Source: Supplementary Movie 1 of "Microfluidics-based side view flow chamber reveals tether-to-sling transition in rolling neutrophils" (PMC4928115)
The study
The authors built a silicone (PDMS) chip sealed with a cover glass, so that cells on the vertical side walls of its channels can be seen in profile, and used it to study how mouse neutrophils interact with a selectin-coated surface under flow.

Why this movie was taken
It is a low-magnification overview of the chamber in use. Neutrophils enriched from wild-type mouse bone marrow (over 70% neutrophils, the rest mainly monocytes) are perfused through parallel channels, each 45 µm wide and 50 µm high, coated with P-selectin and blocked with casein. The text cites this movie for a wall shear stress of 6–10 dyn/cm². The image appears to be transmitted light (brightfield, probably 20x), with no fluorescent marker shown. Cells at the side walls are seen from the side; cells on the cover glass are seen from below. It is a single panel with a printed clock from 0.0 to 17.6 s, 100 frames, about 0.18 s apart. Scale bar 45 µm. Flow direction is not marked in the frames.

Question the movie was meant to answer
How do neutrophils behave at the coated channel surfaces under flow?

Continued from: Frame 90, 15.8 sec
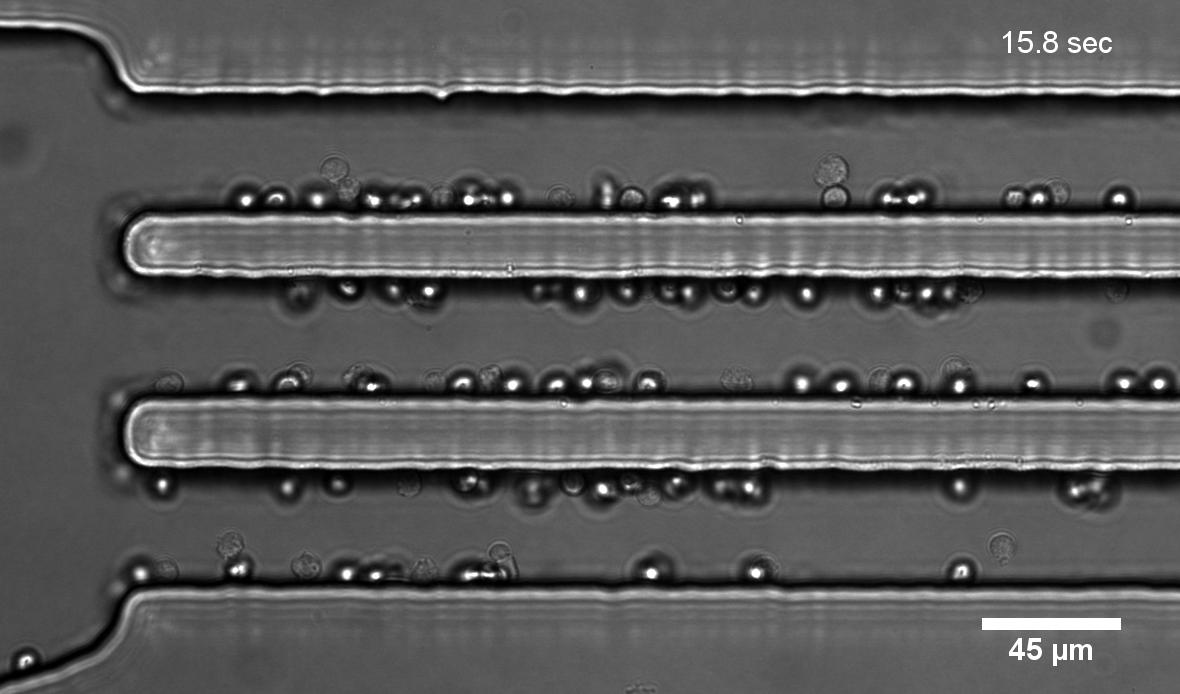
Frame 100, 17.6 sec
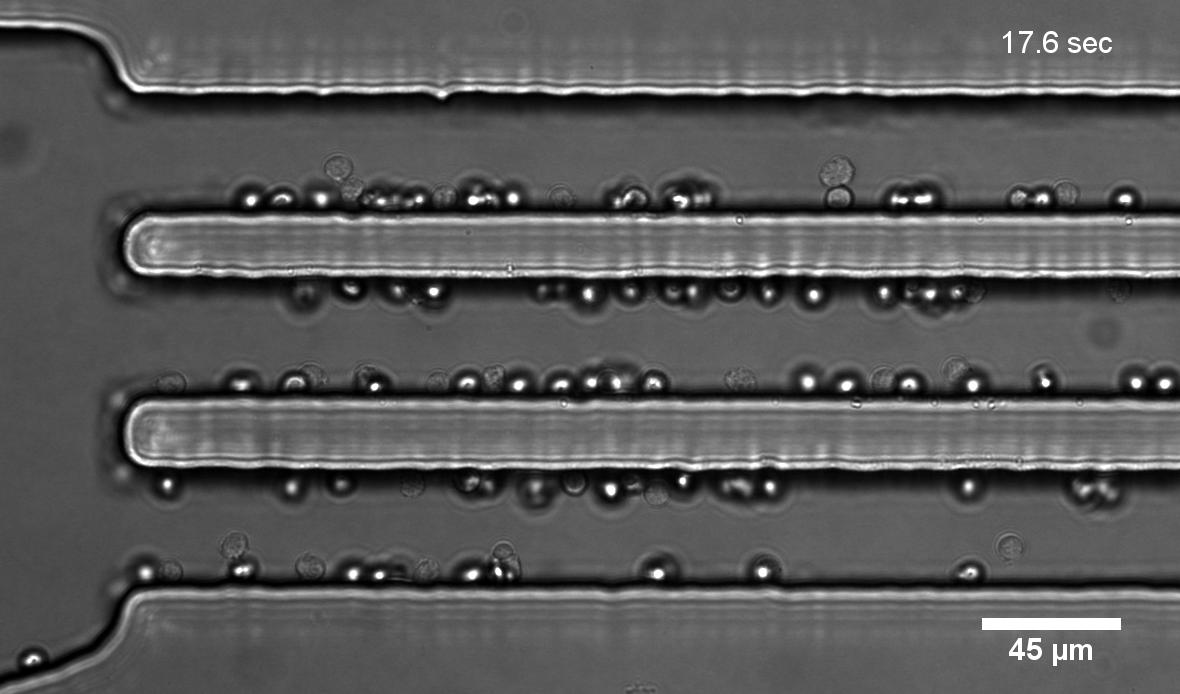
P-selectin bonds keep the population rolling to the end, and the stacked pair comes down rather than being swept off. On the top-channel side of the upper divider, its tall profile leans downstream from about 16.5 s and by 17.4 s has folded against a slower granular cell ahead. If the outer cell had ridden over its partner, it has now tipped forward past it and probably regained direct bonds to the coating; passing at different depths remains possible.

On the lowest-channel side of the lower divider, the lead cell of a group pulls ahead about 6–7 µm, mostly after 16.7 s, while most others advance 1–4 µm.

Far down the middle channel's lower wall, a cell seen in profile shows rotation directly. Its elongated bright core turns about 50° as it advances about 4 µm, with the side facing the channel moving forward and the wall side back. An 8 µm cell rolling without slip would turn about 58° over that distance, so this cell is rolling with little or no sliding; a change of focus would not be expected to match both direction and size. I see no clear capture or detachment. Across 17.6 s, slow, uneven rolling dominates, with little sustained arrest.

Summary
The channel walls present P-selectin, and in other work neutrophils bind it through PSGL-1; bond formation at the front and failure at the rear let flow roll the cell slowly (PMC8230032). Here many cells are already at the walls at 0.0 s, and nearly all creep downstream until 17.6 s while staying roughly round. Isolated wall cells cover about 9–43 µm overall, or 0.5–2.4 µm/s; an unbound cell crossing at 9.6 s moves at 2 mm/s or more. New arrivals are few: one cell is captured from flow on a divider tip between 3.2 and 3.4 s, and others creep in along the curved inlet wall from about 6–7 s. Motion is uneven. Overlapping pairs separate (3.0–7.1 s), cells climb or slip past neighbours (0.7–2.0, 7.8–8.5 and 14.4–17.4 s), and some slip 8–9 µm before slowing (9.4–12.1 s). Two longer slips, of about 19 µm near 2.1 s and 23 µm from 8.9 to 9.6 s, reflect release and recapture; the second is caught in motion. Two cells probably detached, at 9.3–9.4 s and 13.2–13.4 s. Adhesion recovered from most of these near-failures.

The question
Neutrophils at the coated surfaces mostly roll slowly and unevenly, with rare capture, brief slips and rare loss; little sustained arrest is visible. The movie answers this partly. Slow, sustained movement is clear from comparing 0.0, 5.3, 8.9, 14.1 and 17.6 s, when the same isolated wall cells sit progressively farther downstream. True rotation is shown in two cells: one wall cell's core turns about 50° over 4 µm (15.8–17.6 s), and a granular cell's projection swings to the rear by about 6 s, to the front by about 14 s and back to the side by 17 s, about one turn in roughly 30 µm for a circumference near 26 µm. Most other cells are too blurred to exclude some sliding. The movie has no uncoated or PSGL-1-blocked control and no cell labels, so it cannot prove dependence on P-selectin or separate neutrophils from monocytes. In other work at 6–10 dyn/cm², tethers at the rear and slings swung to the front steady such rolling (PMC8230032); this magnification does not resolve them.

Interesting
First, many sharply focused, granular cells beside the walls advance only about 5–13 µm in 17.6 s, whereas similar cells more than 10 µm out cover about 20–35 µm. Corners may offer weaker shear and two adhesive surfaces. The difference is clear, the cause moderately likely. Confocal imaging with flow mapping would test it.

Second, the uppermost wall stays bare while the lowest, similarly shaped side wall carries many cells. Cell delivery or coating may be asymmetric; I am sure of the pattern but not its cause. Staining P-selectin and tracking incoming cells would distinguish these.

Third, the large slips and losses mostly involve cells overlapping or perched on others, while lone wall cells vary in speed but are never seen to let go. Crowding may lift a cell into faster flow and cost it wall bonds; overlap of cells at different depths could mislead, so confidence is moderate. Varying cell density and comparing release rates of lone and touching Ly6G-labelled cells over mapped P-selectin would test this.

